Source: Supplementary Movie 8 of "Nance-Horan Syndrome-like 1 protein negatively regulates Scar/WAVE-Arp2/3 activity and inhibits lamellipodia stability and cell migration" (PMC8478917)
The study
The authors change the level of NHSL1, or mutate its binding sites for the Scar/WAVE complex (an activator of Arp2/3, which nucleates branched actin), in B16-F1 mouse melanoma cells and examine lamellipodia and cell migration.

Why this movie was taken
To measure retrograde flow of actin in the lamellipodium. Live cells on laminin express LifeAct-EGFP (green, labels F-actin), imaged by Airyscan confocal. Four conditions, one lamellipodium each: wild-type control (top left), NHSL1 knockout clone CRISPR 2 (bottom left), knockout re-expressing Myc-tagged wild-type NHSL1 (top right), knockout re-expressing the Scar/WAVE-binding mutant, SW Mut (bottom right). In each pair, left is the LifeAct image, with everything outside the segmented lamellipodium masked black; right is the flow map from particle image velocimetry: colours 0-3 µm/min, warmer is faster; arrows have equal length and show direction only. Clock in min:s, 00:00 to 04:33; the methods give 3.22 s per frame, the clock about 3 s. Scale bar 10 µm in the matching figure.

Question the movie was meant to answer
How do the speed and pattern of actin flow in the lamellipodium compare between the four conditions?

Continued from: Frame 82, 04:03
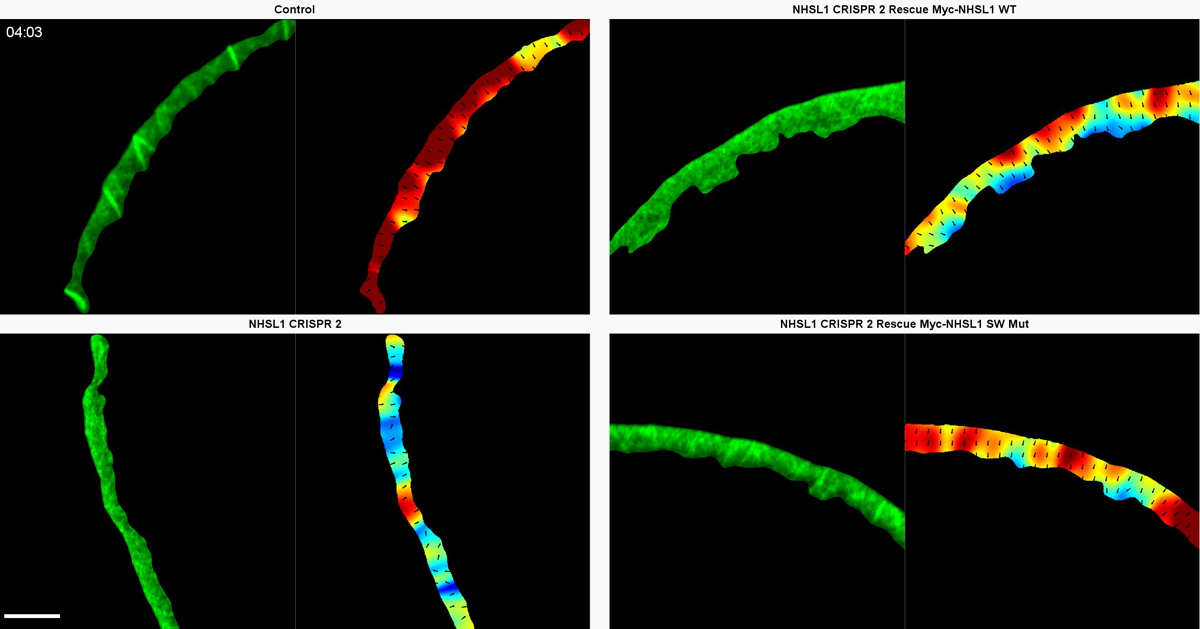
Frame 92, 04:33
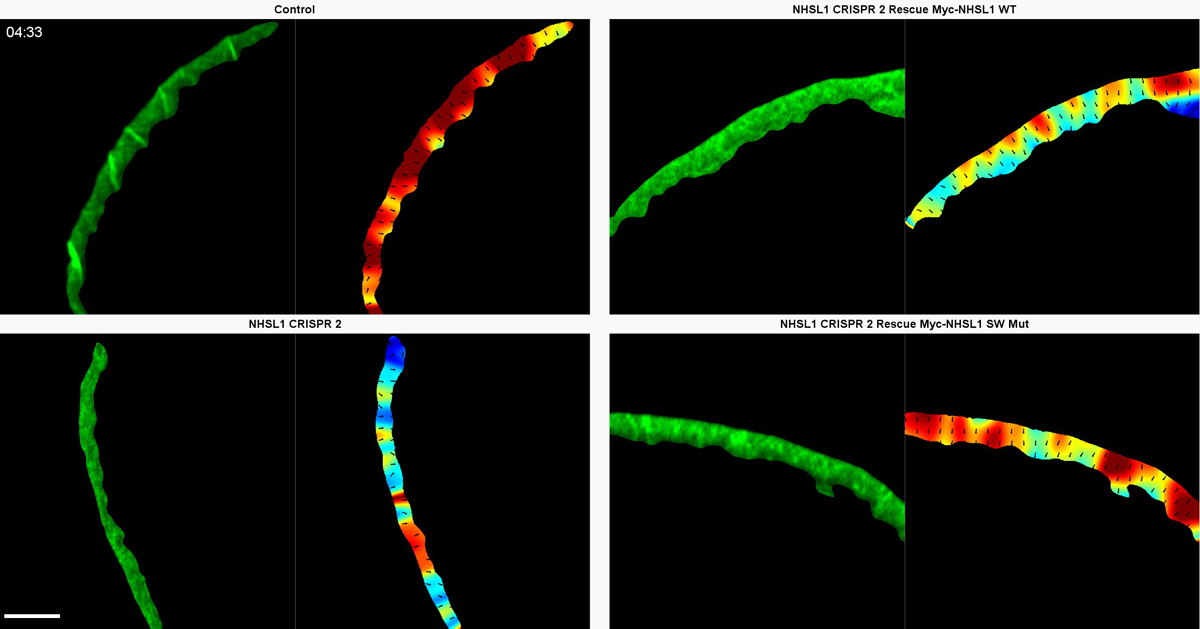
The knockout network stays slowest to the end, and its upper end now nearly stops: flow there falls below 1 µm/min from about 04:09 and its edge moves less than 1 µm, at the very end hardly at all, behind the neck that formed earlier. Its lower half does the opposite, recovering after about 04:18 to patches near 2.5 while advancing about 1.7 µm. Extension from the membrane therefore varies along one edge, not just the share lost to slip.

The control dips briefly to about 2 in mid-front, then again runs at about 3 along much of its front. In the wild-type rescue, the fast strip along the membrane fades from 04:18. Near the upper end the front reaches nearly 3 over an almost stalled rear, so the network is probably compacting or disassembling between them. The SW Mut network clears a slow zone by 04:33 and again flows near 3 in places. These three edges still advance steadily.

Here, NHSL1 loss accompanies slower flow, but the rescues do not clearly separate, so these single cells cannot show that Scar/WAVE binding sets flow. Speed does not measure filament density either: the study is reported to find more Arp2/3 activity yet slower assembly when NHSL1 is lost (PMC11871229), so the knockout network may be denser yet slower.

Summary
Each melanoma cell advances by assembling F-actin behind its leading membrane; from other work, Scar/WAVE-activated Arp2/3 nucleates the branches. The new network partly moves the edge forward and partly slips rearward, so extension roughly equals protrusion plus retrograde flow.

All four cells protruded steadily, about 18–21 µm over 04:33 in three cells and about 15 µm in the knockout. The control network mostly slipped at 2–3 µm/min, with brief local slowing (01:54), and flowed fastest after about 02:40. The knockout stayed mostly at 1–2 µm/min, with shifting stalls (01:30, 02:21) and short faster patches; from about 03:40 its upper end nearly stopped both slipping and advancing. The wild-type rescue began fast, slowed by 00:36, and then often kept a fast strip at the membrane over a slow rear (02:21, 03:06). The SW Mut network began with slow flow but the fastest edge, then reversed the balance: its flow rose from about 1.5 to 2.3 µm/min, staying high after about 03:00, as its edge slowed from about 5.5 to 3.6 µm/min.

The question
The movie answers this partly. Averaged over the whole band and movie, the maps give about 2.5 µm/min in the control, 1.3 in the knockout, 1.7 in the wild-type rescue and 1.9 in SW Mut. About a quarter of the knockout network flows below 1, against about 1% of the control and a tenth of each rescue. The control often reaches the top of the scale, so its value is a minimum. Both rescues are intermediate. They do not separate by speed: wild-type is faster at 00:00, SW Mut at 03:33 and 04:33. They differ somewhat in pattern, with the steepest front-to-rear slowing in wild-type and more zones alternating along the edge in SW Mut.

Adding protrusion to flow near the membrane changes the picture: extension is about 6.5 µm/min in the control, 6.3 in the wild-type rescue and 6.5 in SW Mut, but 4.6 in the knockout. In these cells both rescues therefore extend their network like the control. NHSL1 loss accompanies slower flow and slower extension, but a need for Scar/WAVE binding is not shown. Time-averaged flow from many cells, with rescue expression measured, is needed.

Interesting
First, slow flow in the knockout did not come with extra protrusion; its edge advanced least and its band was the thinnest. This suggests slower network extension rather than stronger adhesion grip alone, and I am fairly confident of that for this cell. Density and Arp2/3 activity remain unknown here. The study is reported to find reduced assembly despite raised Arp2/3 activity, whereas in zebrafish mesoderm Nhsl1b knockdown raises flow and assembly (PMC11871229). Branched networks under load in vitro also grow slower and denser (PMC9328761), so a dense, slow network is plausible. Photobleaching stripes in labelled actin, with kymographs of the edge, would measure extension directly.

Second, flow patches in neighbouring stretches of one edge change within about 10 s in every condition. Local adhesion clutches, membrane load or Scar/WAVE patches could cause this. The velocimetry may smooth over nearly as long, so noise may contribute. In the rescues slip and protrusion sometimes change in opposite senses (wild-type at 03:33, SW Mut over the whole movie), as a changing grip would predict. Imaging paxillin or Scar/WAVE alongside LifeAct would test it.

Third, the wild-type rescue repeatedly flows fast at the membrane over a slow rear, about 2.1 against 1.4 µm/min on average, implying compaction, disassembly or rear gripping. I am fairly sure of the pattern, less so of its link to re-expressed NHSL1. Speckle microscopy of actin turnover, compared across expression levels, could separate these.

